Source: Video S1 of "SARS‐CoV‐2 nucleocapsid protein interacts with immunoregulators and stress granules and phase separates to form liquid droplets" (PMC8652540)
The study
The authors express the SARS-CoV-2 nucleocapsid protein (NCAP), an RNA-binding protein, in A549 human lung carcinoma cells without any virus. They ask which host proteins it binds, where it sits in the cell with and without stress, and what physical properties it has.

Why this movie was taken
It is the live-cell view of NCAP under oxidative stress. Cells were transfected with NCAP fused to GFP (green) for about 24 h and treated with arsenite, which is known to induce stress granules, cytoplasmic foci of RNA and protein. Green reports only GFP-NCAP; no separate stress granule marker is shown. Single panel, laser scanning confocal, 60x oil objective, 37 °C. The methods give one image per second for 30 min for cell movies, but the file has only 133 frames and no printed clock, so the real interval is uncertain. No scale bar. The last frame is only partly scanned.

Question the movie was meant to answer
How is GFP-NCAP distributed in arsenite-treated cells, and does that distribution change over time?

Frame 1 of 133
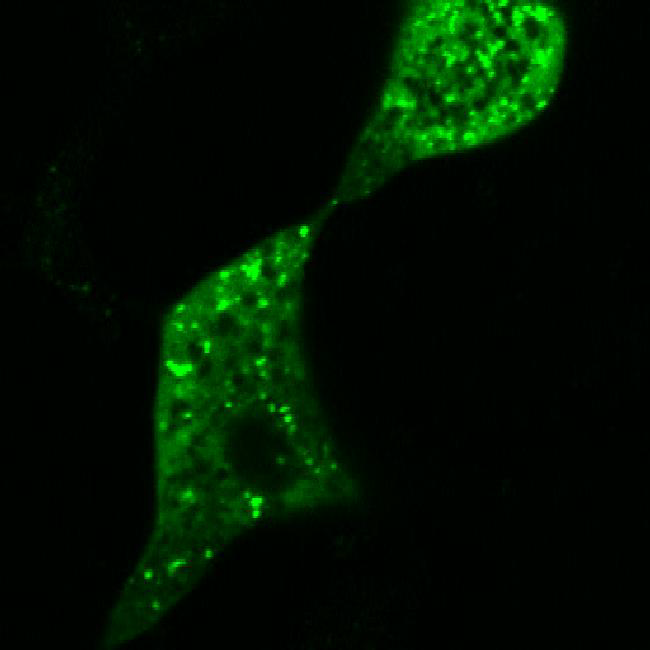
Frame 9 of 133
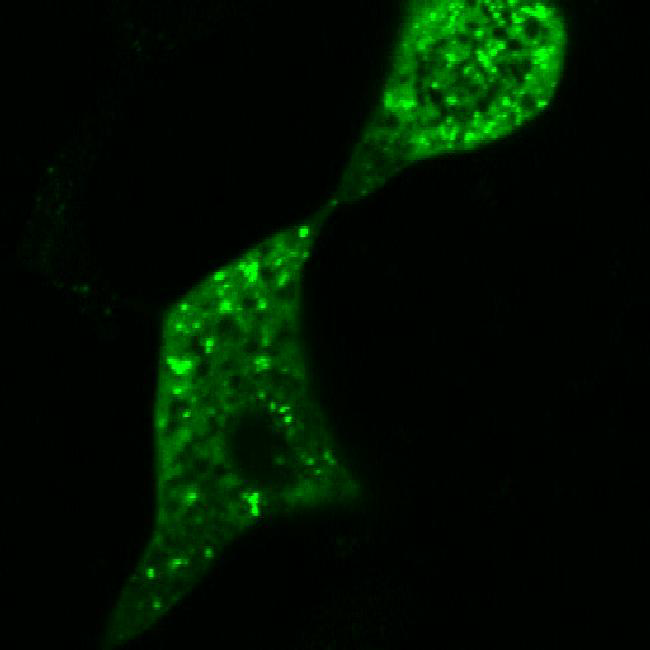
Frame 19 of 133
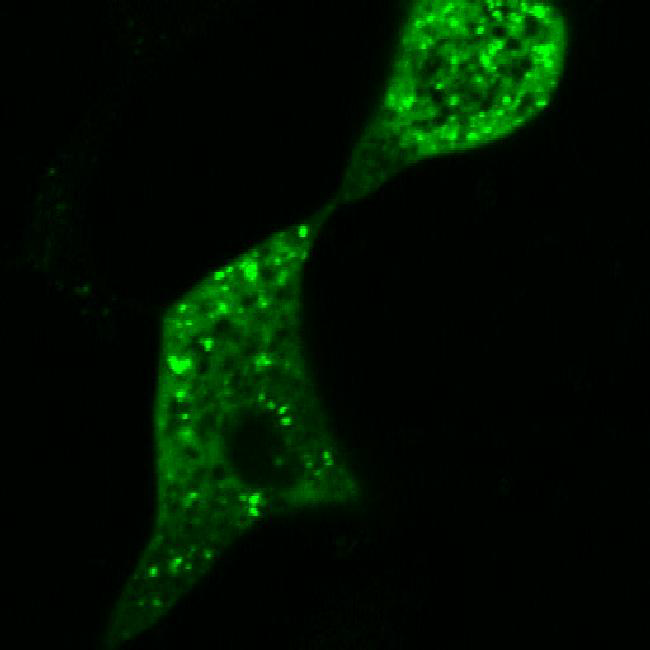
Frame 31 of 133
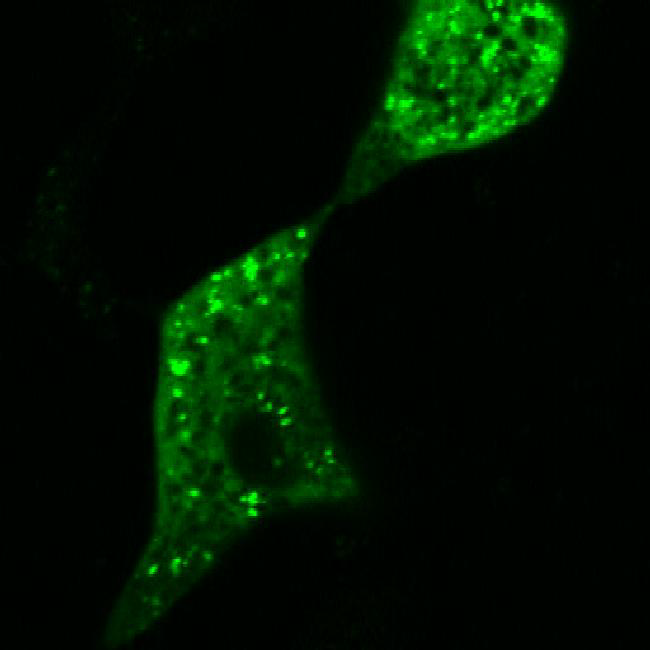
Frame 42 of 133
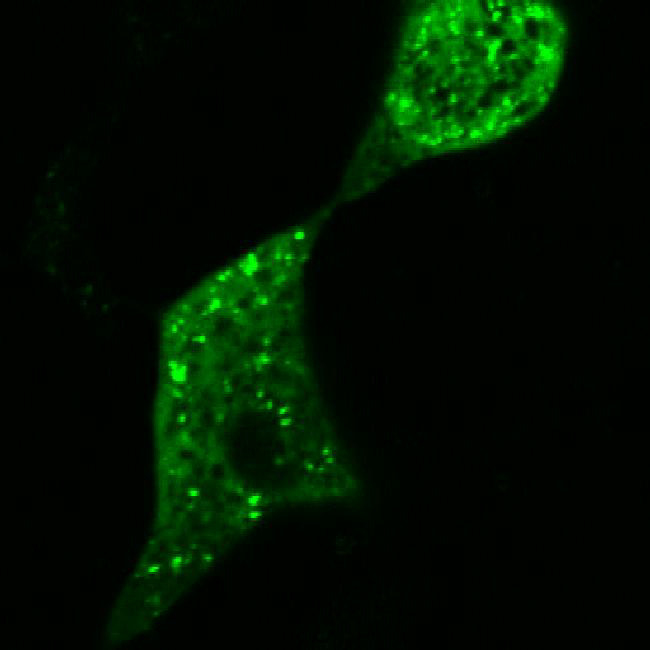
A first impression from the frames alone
A barely labelled third cell also appears to hold NCAP puncta. Seen: dim specks and a faint haze outline another cell, present from frame 1 and still there late in the movie (clearest about frames 65-91). Some specks trail toward the lower cell's corner. The notes treat only two cells. Inference: if these specks are GFP-NCAP, foci exist in a cell whose diffuse pool is almost at background. High expression would then not be needed, and NCAP could be joining RNA-protein granules as a client rather than driving condensation by its own concentration. This is a built-in low-expression comparison for the overexpression concern. Alternatives are autofluorescent lysosomes, compression noise around weak signal, or a cell mostly out of focus.

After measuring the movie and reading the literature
Faint neighbour cell shows weak green stress-granule specks
One faint cell holds moving green specks that travel with the stress-granule protein G3BP1, but it also carries extra G3BP1, so it cannot show how the viral protein behaves on its own at low levels, and the specks are not proven to be the viral protein.

The decisive tests are missing: no in-focus cell with RFP-G3BP1 and no GFP-NCAP, no untransfected stressed cell, and no series of cells across expression levels. What follows concerns one faint cell in one recording.

The first reader noticed a nearly dark third cell and proposed it as a built-in test of what the SARS-CoV-2 nucleocapsid protein does when scarce. The cell and its specks are real. They are present from frame 1 to 132, can be followed for up to 130 frames, move about as much as lower-cell foci, and are absent from empty field.

The companion videos change the picture. S1, S2 and S3 are one recording, so they are not repeats, but they supply the marker. In red the third cell is not barely labelled: it has RFP-G3BP1 at about the lower cell's level, with green 10 to 16 times weaker than the bright cells.

Are the specks NCAP at G3BP1? Red sits at 30 of 30 tracked specks, against 25% of random points, and moved with 25 of 26 that moved. A red-only fourth cell, one blurred control, puts bleed-through at 0.083 of red, too little. Weak GFP-NCAP at G3BP1 granules is the best explanation, at about 62%. Several results pull the other way. In the same tracks green fell to about 0.78 here (8 tracks) but stayed near 1.0 in the lower cell (24 tracks). Speck red faded no differently from surrounding red, and red texture is weaker than in the bright cells. Lysosomes holding RFP remain at about 25%.

Does this make NCAP a client? Untested. Extra G3BP1 can nucleate granules, and the authors say NCAP enters granules made that way without stress. This is a low-NCAP, high-G3BP1 cell. Nor are its foci reliably stronger against the diffuse pool: ratios of 3.0, 2.4 and 1.8 become 1.9, 2.3 and 1.8 with a hidden black level of 6.

The idea is not new. The paper says NCAP might not be a nucleator, and Fig. 5A appears to show dim cells with NCAP granules and endogenous markers. Elsewhere G3BP1 knockdown suppresses N puncta, and N added to permeabilized stressed cells joins granules; another study favours N-driven condensates. I found no plot of foci against expression.

A green thread joins the third and lower cells, but no crossing was seen; unequal plasmid uptake is simpler.

Next test: many cells with GFP-NCAP only, endogenous G3BP1 stained, foci plotted against expression, plus RFP-G3BP1-only controls.

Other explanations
Autofluorescent lysosomes, or lysosomes holding degraded RFP: about 25%. For: small moving specks; upper-arm specks sit where diffuse G/R is about 0.10, near bleed-through; faster green fading in same-track measurement. Against: plain autofluorescence should not fade in red like RFP, and off-cell clusters differ in colour and fading. RFP-loaded lysosomes would fit the red data, including co-movement, so this is not excluded.
RFP bleed-through or a green species of the RFP: about 5%. Against: the fourth cell has mean red 17.0 but G/R 0.083 and 0-2 specks, and top-speck green stays near 14 while red falls almost 3-fold. Caveat: the fourth cell looks blurred and is the only such control (n = 1).
A bright cell mostly out of focus: about 2%; its red matches the lower cell but green is 10 times lower.
GFP-NCAP delivered through the thin green thread: about 5%; see novel case.
Compression noise: under 1%; tracks last up to 130 frames and match a separately encoded red movie.

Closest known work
Nearest: PMC7817956 (Wang 2021, opened, most of text). Same: GFP-N condenses with G3BP1 under arsenite. Differs: HeLa, and G3BP1 knockdown suppresses N puncta, a direct dependence test. Left as new here: nothing beyond one faint cell.
PMC8652540 (source, opened): says NCAP enters G3BP1 granules and is probably not a nucleator; Fig. 5A has dim cells with granules. No plot of foci against expression found.
PMC7699647 (opened, passages): labelled N added to permeabilized arsenite-stressed HeLa cells joins G3BP1-positive SGs; no expression needed.
PMC7820290 (opened, passages): inducible Clover-N forms condensates in about 20% of U2OS cells and recruits G3BP1 but not other SG proteins tested; favours a driver role.
PMC9215227 (opened, passages): N suppresses arsenite SGs in A549; excess G3BP rescues, so G3BP1 level matters.
PMC8368218 (opened, passages): N mutants lacking G3BP1/2 binding; no expression threshold in passages returned.
PMC9348789 (opened, passages): N transfers to neighbouring cells but binds their surface.
PMC9299553 (abstract only): nanotube spread of virus, not isolated N.

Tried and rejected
Compression noise: rejected. Red bleed-through: unlikely, on one blurred control cell. Same material as off-cell clusters: unlikely by colour and fading. Foci relatively stronger at low expression: not established, order changes with black level. Red fading as proof of granules: withdrawn, since surrounding red fades equally. Red texture as a focus check on the fourth cell: inconclusive, third and fourth similar. Transfer through the thread: not established. A check returned nothing; replaced by a check. Red brightness steps near frames 55-60 and 99-102 hit all regions and not green, so red was compared only between regions. Searches for an expression threshold found none.

